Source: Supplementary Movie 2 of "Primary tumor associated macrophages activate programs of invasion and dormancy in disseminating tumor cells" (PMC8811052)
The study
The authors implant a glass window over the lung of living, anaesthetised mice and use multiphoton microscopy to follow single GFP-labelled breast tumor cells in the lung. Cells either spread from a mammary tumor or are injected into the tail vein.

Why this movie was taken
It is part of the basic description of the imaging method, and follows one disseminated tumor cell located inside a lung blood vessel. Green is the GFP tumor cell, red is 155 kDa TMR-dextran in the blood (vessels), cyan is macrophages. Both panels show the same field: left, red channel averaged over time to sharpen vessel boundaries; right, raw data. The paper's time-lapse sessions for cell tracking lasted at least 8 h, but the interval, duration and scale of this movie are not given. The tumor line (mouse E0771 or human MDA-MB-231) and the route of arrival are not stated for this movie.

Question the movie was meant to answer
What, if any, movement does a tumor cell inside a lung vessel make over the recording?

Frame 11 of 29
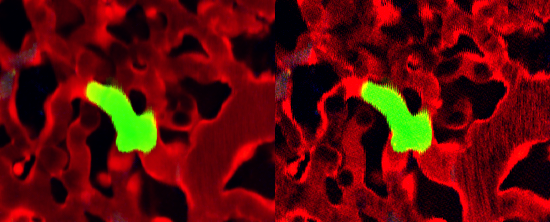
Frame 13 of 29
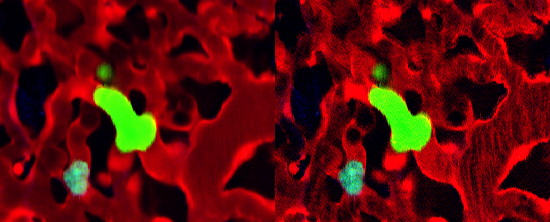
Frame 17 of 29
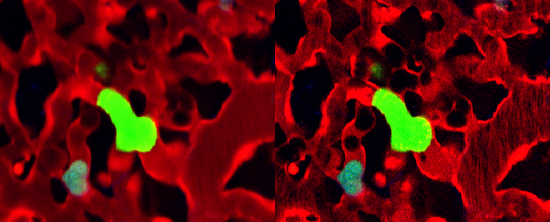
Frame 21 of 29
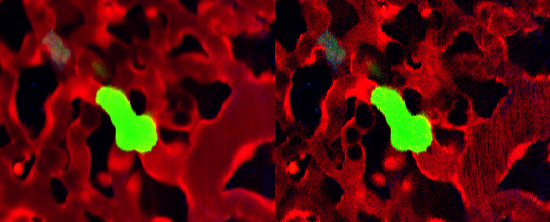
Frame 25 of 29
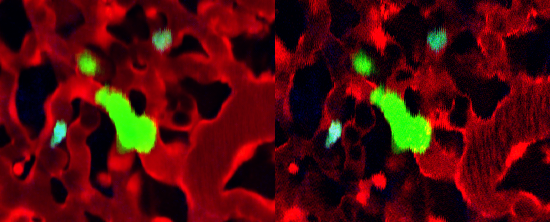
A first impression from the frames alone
Dextran-excluding cells queue from the tumor-cell end backward, then clear as the arm shortens. Seen: the first round dark cell holds at the bend nearest the arm by frame 8, a second lies behind it by frame 12, and a third farther back by frame 20. The far end refills with plasma first in frame 28, and the whole segment is clear in frame 29, when the arm is shortest. Inference: this order fits cells, probably leukocytes, travelling toward the arm and stacking behind a blocked exit, then advancing out through it. It therefore gives a possible local flow direction. A counterpoint is that in frames 12-23 the arm had already given ground while the stall persisted, and the branch was mostly clear in frames 1-7 with the arm at a similar place. The first leukocyte could itself be the plug.

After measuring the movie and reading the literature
Blood cells stall beside a lodged tumor cell
In one small lung vessel opening beside one lodged tumor cell, three unlabelled blood cells lined up one after another and had gone by the last frame; whether the tumor cell's arm had anything to do with it cannot be told from this single event.

A tumor cell lodged in a lung capillary fills its own vessel. The question is whether it also holds up blood cells in a neighbouring branch. The decisive tests (leukocyte label, flow line scans, matched capillaries without a tumor cell) cannot be run here, and this is one event.

The queue is real. A plasma-filled branch beside the arm gains a dark cell at its bend from frame 6, a second behind it in frame 12 and a third in frame 20; all are gone in frame 29. Lateral drift is under a pixel. Focus drifts, with a step near frames 16-18 that probably makes the first cell look blacker, but frames 28 and 29 correlate at 0.91, like earlier neighbours, so the clearing is not a refocus.

Travel toward the arm is a fair inference. Cells stack away from the mouth, close up toward it in frames 22 and 27, and in frame 28 the leading edge enters the mouth while the far part refills. They separate again in frame 23, so movement was to and fro.

The link to the arm is unsettled. For it: the branch is occupied only when the tip is within 8.5 px of the mouth; the alignment is the most extreme of 29 circular shifts (p=0.034); release coincides with the largest outward step (+6.9 px) and the first arrival with the second largest inward step. Against it: this rests on one arrival and one release, chosen after seeing them; graded darkness does not follow the tip (0.21, p=0.28); cells 2 and 3 come at unremarkable steps; and the stall persists at 8-8.5 px, about where the tip stood when the branch was clear. Leaving cells could have moved the tip.

Stalling is not special to this branch. One other vessel site, 35-39 px from the tumor cell, is dark in frames 14-29 and does not clear in frame 29. Movie 3 has a single stalled cell beneath its tumor cell; Movie 1's dark bodies pass within a frame or two. An ordered queue repeats in 0 of 2 movies.

The likeliest account (about 55%) is ordinary retention: the first cell plugs a narrow bend, others collect, and the plug yields. Identity is inferred. A bright junction hinted at reduced flow, but it is saturated and its change is not significant (p=0.069).

The paper does not describe the queue; Supp. Fig. 1a hides it, and Figs 1 and 3 show other cells. Leukocyte retention in lung capillaries is long known. What is new is one ordered example beside a tumor cell.

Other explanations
1. The arm tip narrows or presses the exit, and its withdrawal frees the queue (about 22%). For: the alignment and step ranks above. Against: graded bend darkness does not track tip position (Spearman 0.21, p=0.28; without frame 29, 0.13, p=0.51); arrivals of cells 2 and 3 fall on unremarkable tip steps (ranks 28 and 8 of 28); stall persists at 8-8.5 px. Leaving cells could have moved the tip instead.
2. The tumor cell body lowers flow in the shared junction, making the branch a trap (about 15%). For: junction red is 1.6-3.1 times the large vessel while occupied (median 2.49) and 1.1 in frame 29. Against: it was already 1.15-2.06 in empty frames 1-5; the difference is not significant by circular shift (p=0.069); the signal is saturated in many frames (100% of pixels in frames 7, 13-16, 21) and bright endothelium adds to it.
3. Focus drift or other causes (about 8%). For: the tumor-free pattern falls to 0.61-0.68 correlation with frame 1 by frames 25-29, with a step at frames 16-18 when cell 1 turns fully black; the early partition may be a focus effect. Against: frames 28 and 29 correlate at 0.91, like neighbours before.
Separate from these: cells 2-3 may be red cells rather than leukocytes (5-6 um).

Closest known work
Nearest, PMC7145899 (opened at keyword passages): review of lung intravital microscopy; alveolar capillaries are the main site of leukocyte retention, by mechanical hindrance plus adhesion. Same: blood cells held in narrow lung capillaries. Left as new: one ordered three-cell queue with release beside a lodged tumor cell.
PMC8849286 (opened): NK cells in lung capillaries stall, crawl and rejoin flow, and meet tumor cells static in capillaries; median crawl 2.5 min. Same setting; labelled motile cells, no queue.
PMC12126238 (opened): neutrophils deform to squeeze through lung capillaries under 5 um. Same mechanism; no tumor.
PMC10495839 (opened): brain capillary stalls of seconds. Same kind; other organ and time scale.
PMC13419584 (not opened): neutrophil confinement in lung capillaries.
No search hit describes a blood cell queue beside an arrested tumor cell; titles and abstracts only.

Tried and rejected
Graded correlations of bend darkness, branch brightness and mouth continuity with tip position were not significant; the continuity score was noisy and is not used. A field-wide dwell map put the bend as the longest compact dark site but also flagged vessel edges and drift, so its counts are not used as rates. My first draft counted the site at (392,77), dark in frames 14-19, as a control; it is only 11-16 px from the tumor cell and was dropped as one. The right-hand loop looked like a stall but its chosen site did not measure dark. Junction brightness as a flow measure was downgraded for saturation and p=0.069. Matching frames to Supp. Fig. 1a for an interval was not secure.

